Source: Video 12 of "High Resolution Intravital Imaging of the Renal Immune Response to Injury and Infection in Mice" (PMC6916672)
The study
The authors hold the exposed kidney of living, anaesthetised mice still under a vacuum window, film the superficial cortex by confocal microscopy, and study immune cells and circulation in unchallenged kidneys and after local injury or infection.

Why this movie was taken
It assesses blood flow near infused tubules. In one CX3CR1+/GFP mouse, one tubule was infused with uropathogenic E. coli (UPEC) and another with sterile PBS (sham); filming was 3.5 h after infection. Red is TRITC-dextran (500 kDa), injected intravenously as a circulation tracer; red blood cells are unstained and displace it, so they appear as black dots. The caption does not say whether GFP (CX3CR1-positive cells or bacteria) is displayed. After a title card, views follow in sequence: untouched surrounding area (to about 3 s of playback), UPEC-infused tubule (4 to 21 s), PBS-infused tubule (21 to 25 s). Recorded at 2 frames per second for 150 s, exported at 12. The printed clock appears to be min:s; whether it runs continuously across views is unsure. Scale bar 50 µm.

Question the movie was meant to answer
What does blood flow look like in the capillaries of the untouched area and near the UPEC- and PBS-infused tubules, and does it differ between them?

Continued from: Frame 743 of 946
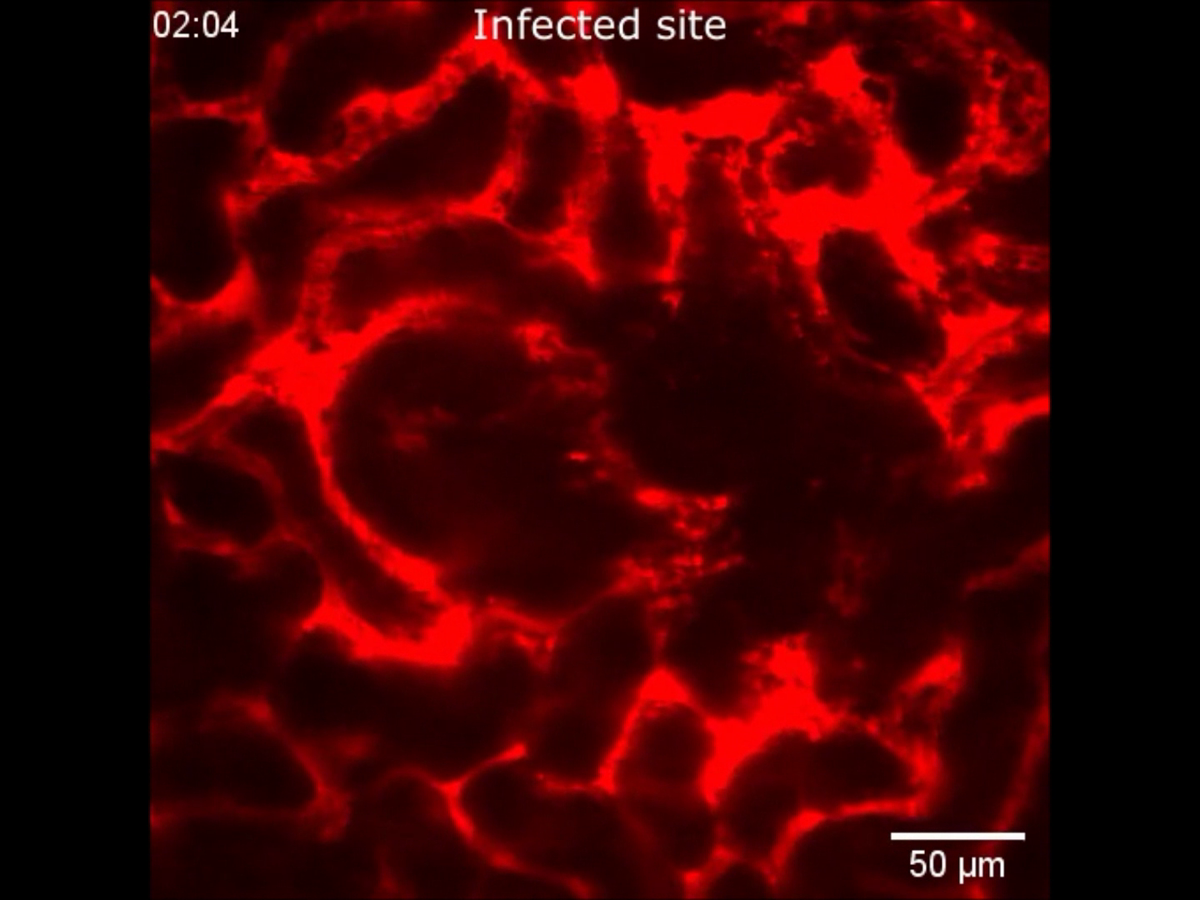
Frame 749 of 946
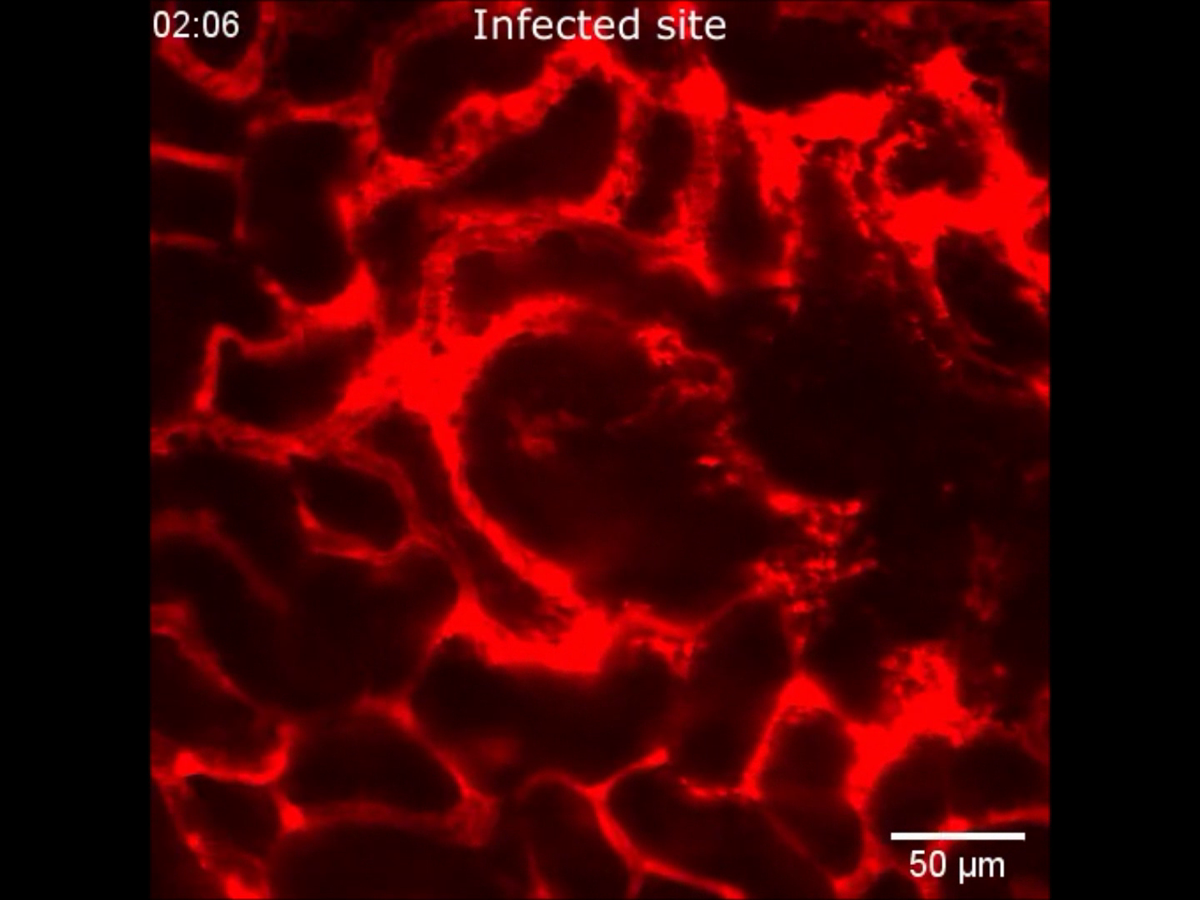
Red cells are probably still moving through the arched vessel beside the infected core, while blood inside the core stays stopped. Where this vessel bends, its shadows turn from lengthwise streaks into fine crossbands. If the scan line runs along the first limb and across the second, as the partly blurred frame suggests, passing cells would leave both patterns; stationary cells should look alike in either limb. Over the same 2 s, the granular fragments and hooked thread keep their arrangement as the tissue slides by, and the pools do not spread.

The pan exposes another 40-45 µm of cortex beside the rounded area. Its tubules are surrounded by smooth, plasma-filled capillaries without large leaky patches, so the failure remains bounded on this side too. That fresh tissue has been visible too briefly to judge its flow.

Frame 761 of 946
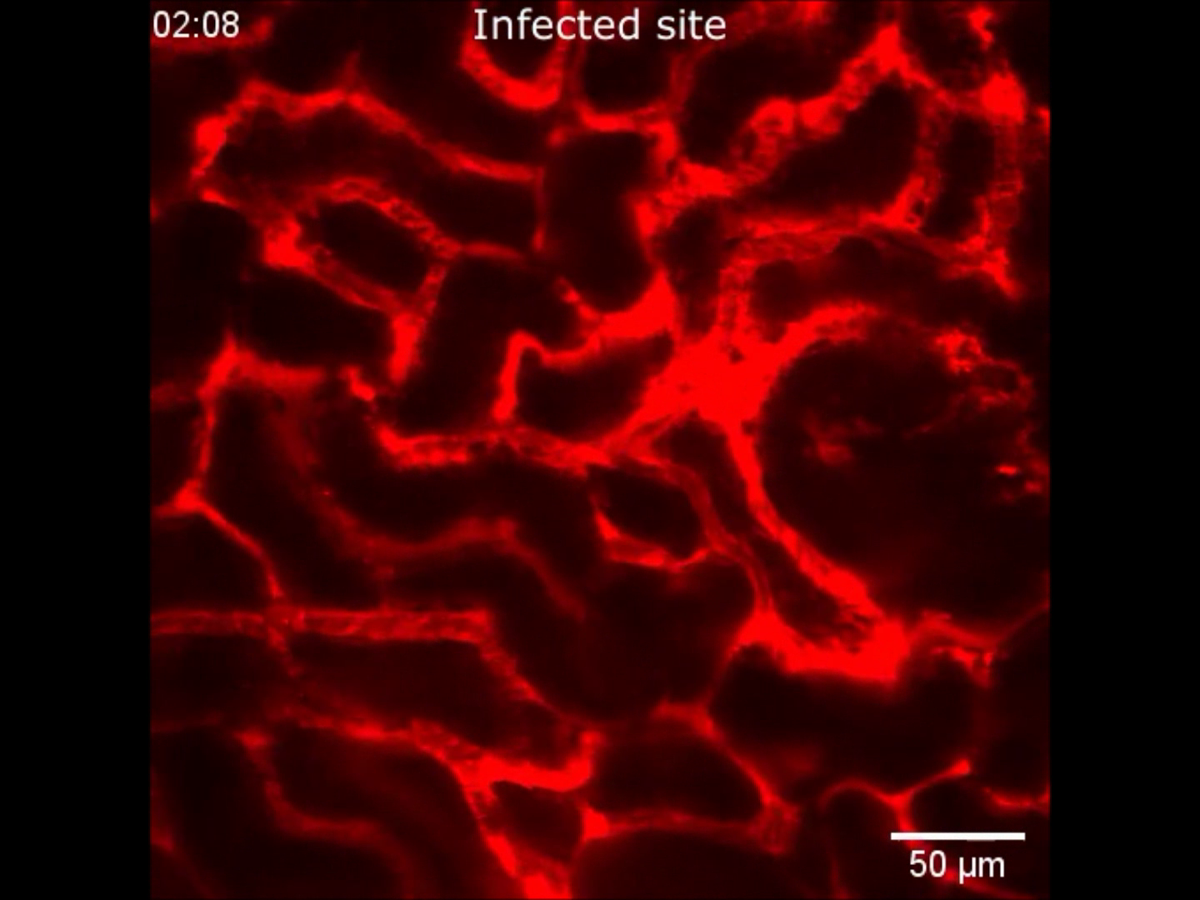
Beyond its damaged core, the infected kidney keeps an open capillary bed on this side, where red cells are probably still passing. The pan exposes about 110 µm more cortex, so capillaries can now be followed to roughly 220 µm from the rounded tracer-poor area. They form a plasma-filled mesh around tubules of ordinary width, with no broad leaky pools or tracer-free zone, much like untouched cortex. This makes a general loss of renal perfusion still less likely.

Several of these vessels carry crossbands, fine mottling or lengthwise streaks, and the streaks in the vessel entering the bright junction change over the 2 s, as passing red cells would produce. The pan and focus also change, so speed and direction stay unreadable.

By contrast, the dark finger-like gaps at the lower junction and the fragments inside the rounded area keep their arrangement while in view. Blood there probably remains stalled, with perfused vessels only tens of micrometres away.

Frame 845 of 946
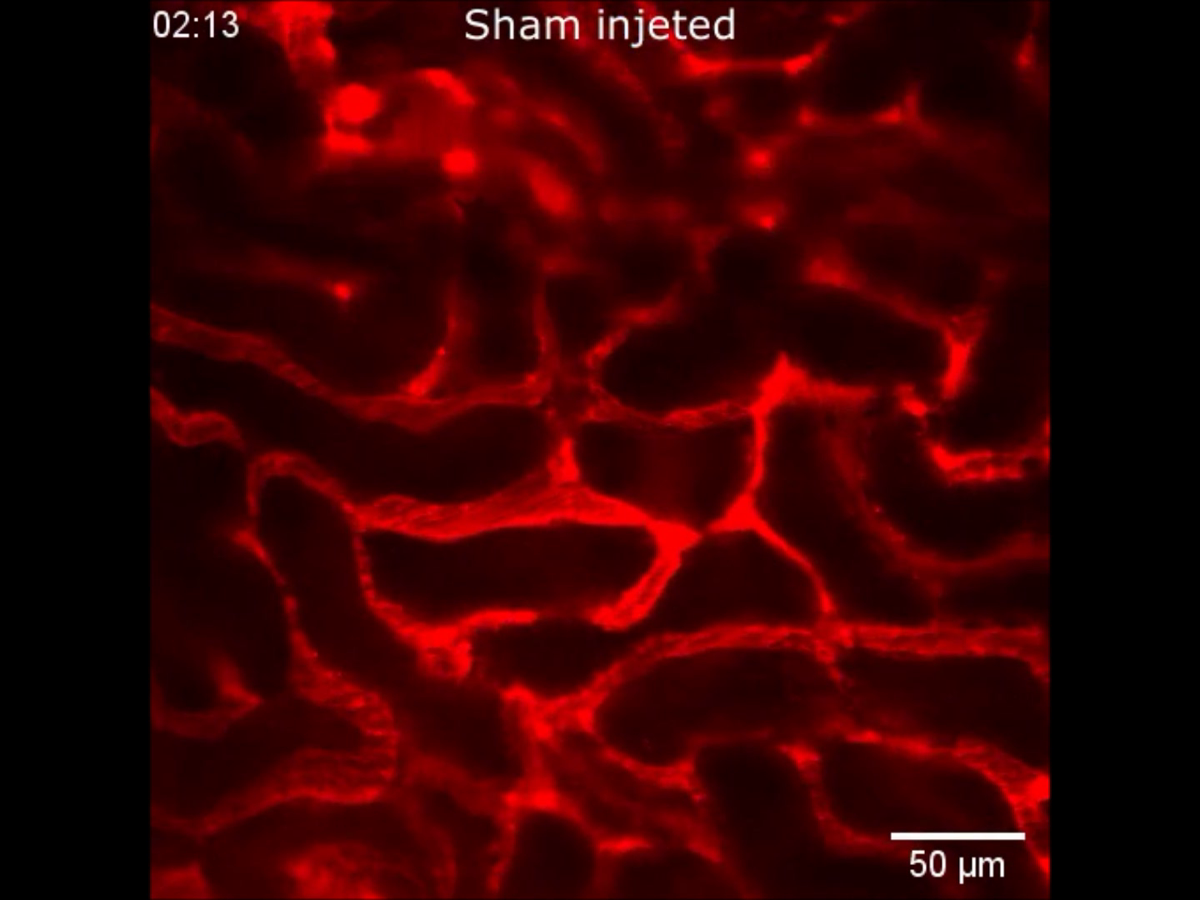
The infected and sham sites share one capillary bed, and the pan crosses between them without leaving plasma-filled vessels. The label changes from infected to sham at 02:13 while the same tissue is in view, and the sham view then resumes from that time, so the healthy mesh credited to the infected side also belongs to the sham's surroundings.

Between the two, plasma-filled capillaries surround tubules of ordinary width. While focus holds, streaks in the long straight vessel and crossbands in curved ones change from frame to frame, so red cells are probably passing. No tracer-free core like the infected one is evident.

The sham has a disturbance of its own. Roughly 300 µm from the rounded tracer-poor area, ragged dextran patches come into view beside an oval, tubule-like profile holding a faint haze, with dark dots and bright granules close by. They could be a small leak from puncture or fluid pressure, although a ragged patch also occurred in untouched cortex. At the end this part blurs into rounded bright spots as focus moves. Two capillaries running from its edge stay filled, and their patterns change.

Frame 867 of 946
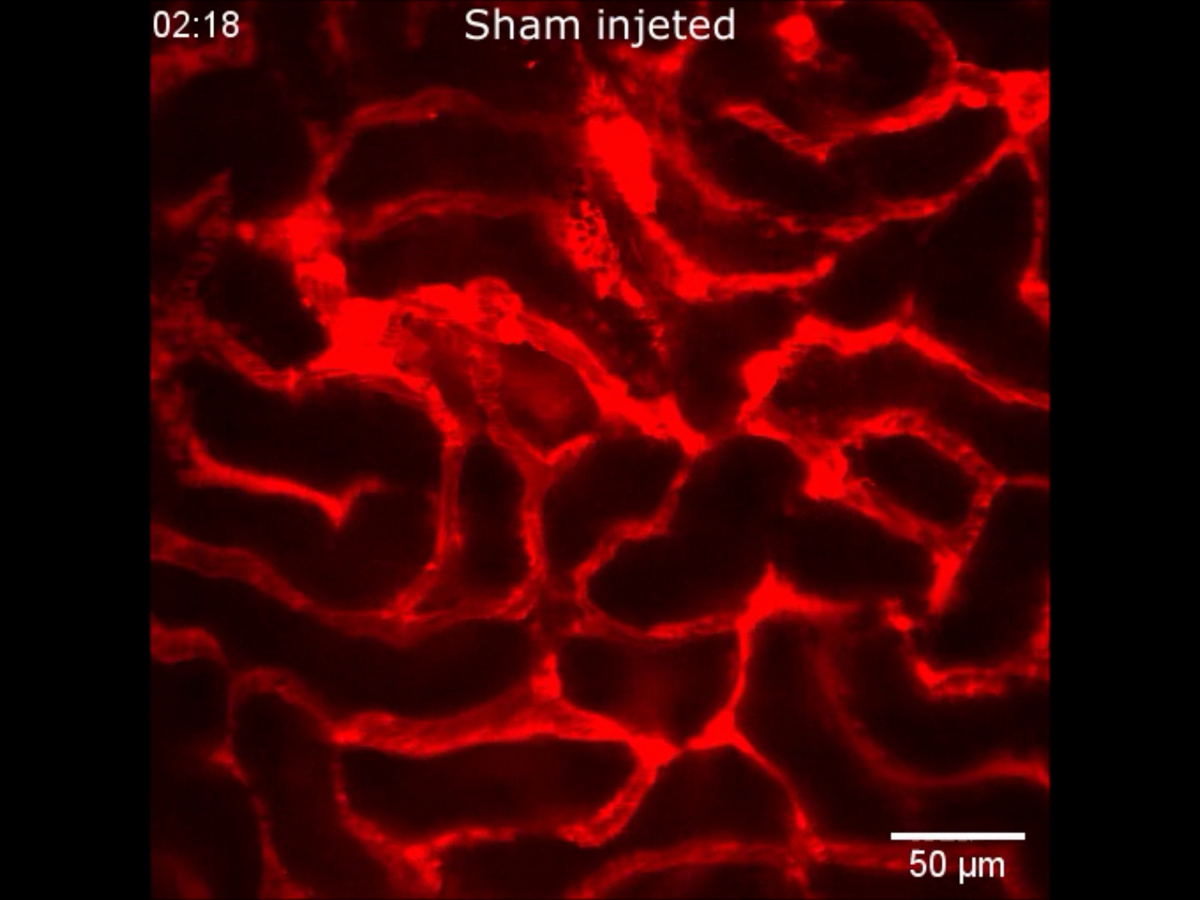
The sham site probably carries a small vascular injury of its own, but the capillary bed around it stays open. Its ragged dextran pools, 20-30 µm across, return to focus. The largest is only slightly bigger than the ragged patch in untouched cortex and far smaller than the pools at the infected site, so by themselves the pools are weak evidence of leakage. Nearby, a granular strip about 15 µm wide is crowded with dark dots, as packed red cells would be, though it has been sharp too briefly to prove stasis. Puncture or fluid pressure alone could therefore cause some plugging and perhaps leakage.

The haze in the oval, tubule-like profile expands and recedes as focus shifts. Plasma may have entered a damaged tubule, but an out-of-plane pool could look alike. The pools keep their shapes over 5 s.

Unlike the infected core, this damage lies among plasma-filled capillaries, two of them running from its edge with changing streaks and crossbands, so red cells probably still pass within tens of micrometres. No comparably large tracer-free zone is evident so far.

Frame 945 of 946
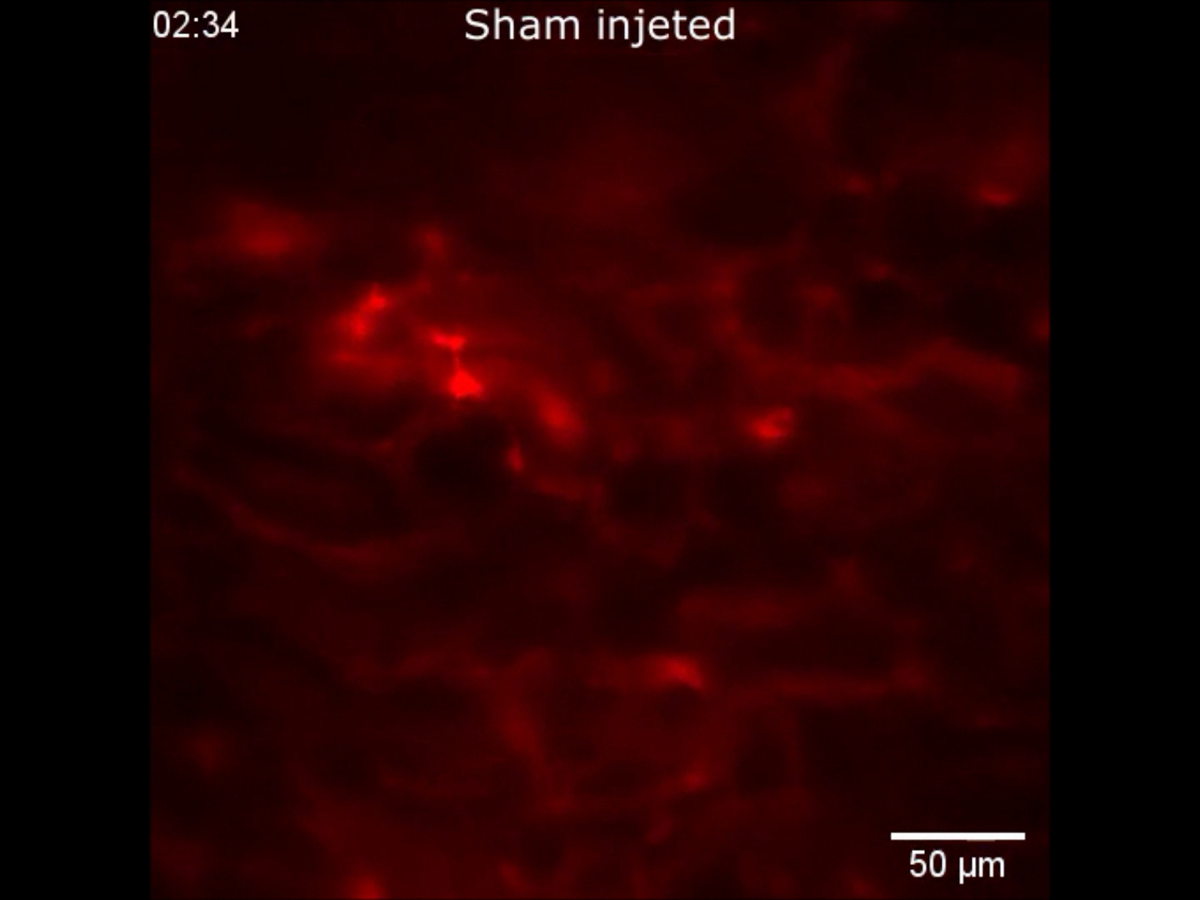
The capillary bed around the sham site stays open to the last sharp view, so puncture and fluid alone have not reproduced the infected site's large, bloodless core. Plasma-filled vessels surround nearly every tubule, and their changing streaks and crossbands suggest passing red cells, although focus contributes.

The sham injury is probably real but small. In the granular strip, the honeycomb of dark dots returns in nearly the same arrangement for about 6 s, through a loss of focus and back, so red cells are probably stalled there. The pools do not visibly spread.

The haze in the oval profile lengthens into a curved band as focus moves, probably deeper. This favours plasma inside a damaged tubule, perhaps the infused one, though a deeper leak could look alike. The final dimming affects the whole field and follows this focal shift, so it is not evidence that circulation stopped.

Infection therefore probably drives most of the vascular shutdown, but this compares one tubule of each kind in one mouse.

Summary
Peritubular capillaries carry blood between the tubules of the renal cortex. TRITC-dextran marks their plasma, and red cells exclude it. In untouched cortex, viewed for about 17 s, capillaries form a continuous filled mesh whose streaks and bands are replaced within about half a second, as passing red cells would do.

At the UPEC site that mesh is broken. Between 00:30 and 02:04 on the printed clock, two tracer-poor areas, together roughly 230 by 130 µm, never refill. Granular dextran fragments keep their arrangement, as clots or packed red cells would, and ragged pools along two margins probably mark plasma leaked through damaged endothelium. The pools do not spread, so the injury was established before filming. Vessels tens of micrometres away stay filled and probably carry blood.

The pan runs on without a break to the PBS site, roughly 300 µm away (in view from about 02:10 to 02:34). Capillaries there remain mostly open, with one probably plugged strip and small ragged pools that may be leaks. The last frame is dim because focus shifted. In other work, UPEC in rat tubules led to capillary clotting within 3-4 h that helped confine bacteria (PMC3044688); this movie does not test that.

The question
The movie answers partly. Capillaries in untouched cortex are perfused (frames 107-199). Near the UPEC-infused tubule, plasma-filled vessels are missing from the core, and blood in its remnants appears stopped; leaky patches probably flank it, while neighbouring capillaries very probably still flow (frames 259-761, clearest at 289, 543-565 and 743). Near the PBS-infused tubule most capillaries stay filled and probably flowing, with a much smaller injury (frames 771-783 and 845-945).

The structural difference is clear, and infection is its likely main cause. Flow speed and direction are unreadable at two frames per second, neither infused tubule is identified with certainty, and each treatment has one tubule in one mouse. Untouched cortex also holds one ragged bright patch, so pools of that size alone do not prove leakage.

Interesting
1. Streaks change in the arched vessel beside the core while fragments 25-30 µm away stay fixed, even during about 4 s of nearly steady focus (frames 543-565). Plugging may be capillary by capillary, with blood diverted through open branches. Fairly sure of the contrast, unsure of the diversion. Fast line scans, with platelet and fibrin labels, would test it.

2. A smooth vessel curves around the rounded tracer-poor area, which stays dark as focus shifts (frames 573-743). A swollen infused tubule may displace or compress capillaries, adding to any clotting. Low confidence, because a hooked tracer thread inside also fits several tubules with closed vessels. Labelled bacteria, an epithelial marker and z-stacks would separate these, and anticoagulation should reopen clotted vessels but not compressed ones.

3. The sham site has ragged pools, haze in an oval profile, and a strip of dark dots that stay fixed for about 6 s (frames 771-945). Puncture or fluid pressure may injure endothelium and let plasma into a tubule. Fairly sure of a small plugged segment, unsure of leakage and tubular entry. Comparing puncture alone with PBS at several pressures, imaged in depth with a labelled tubule wall, would test both.

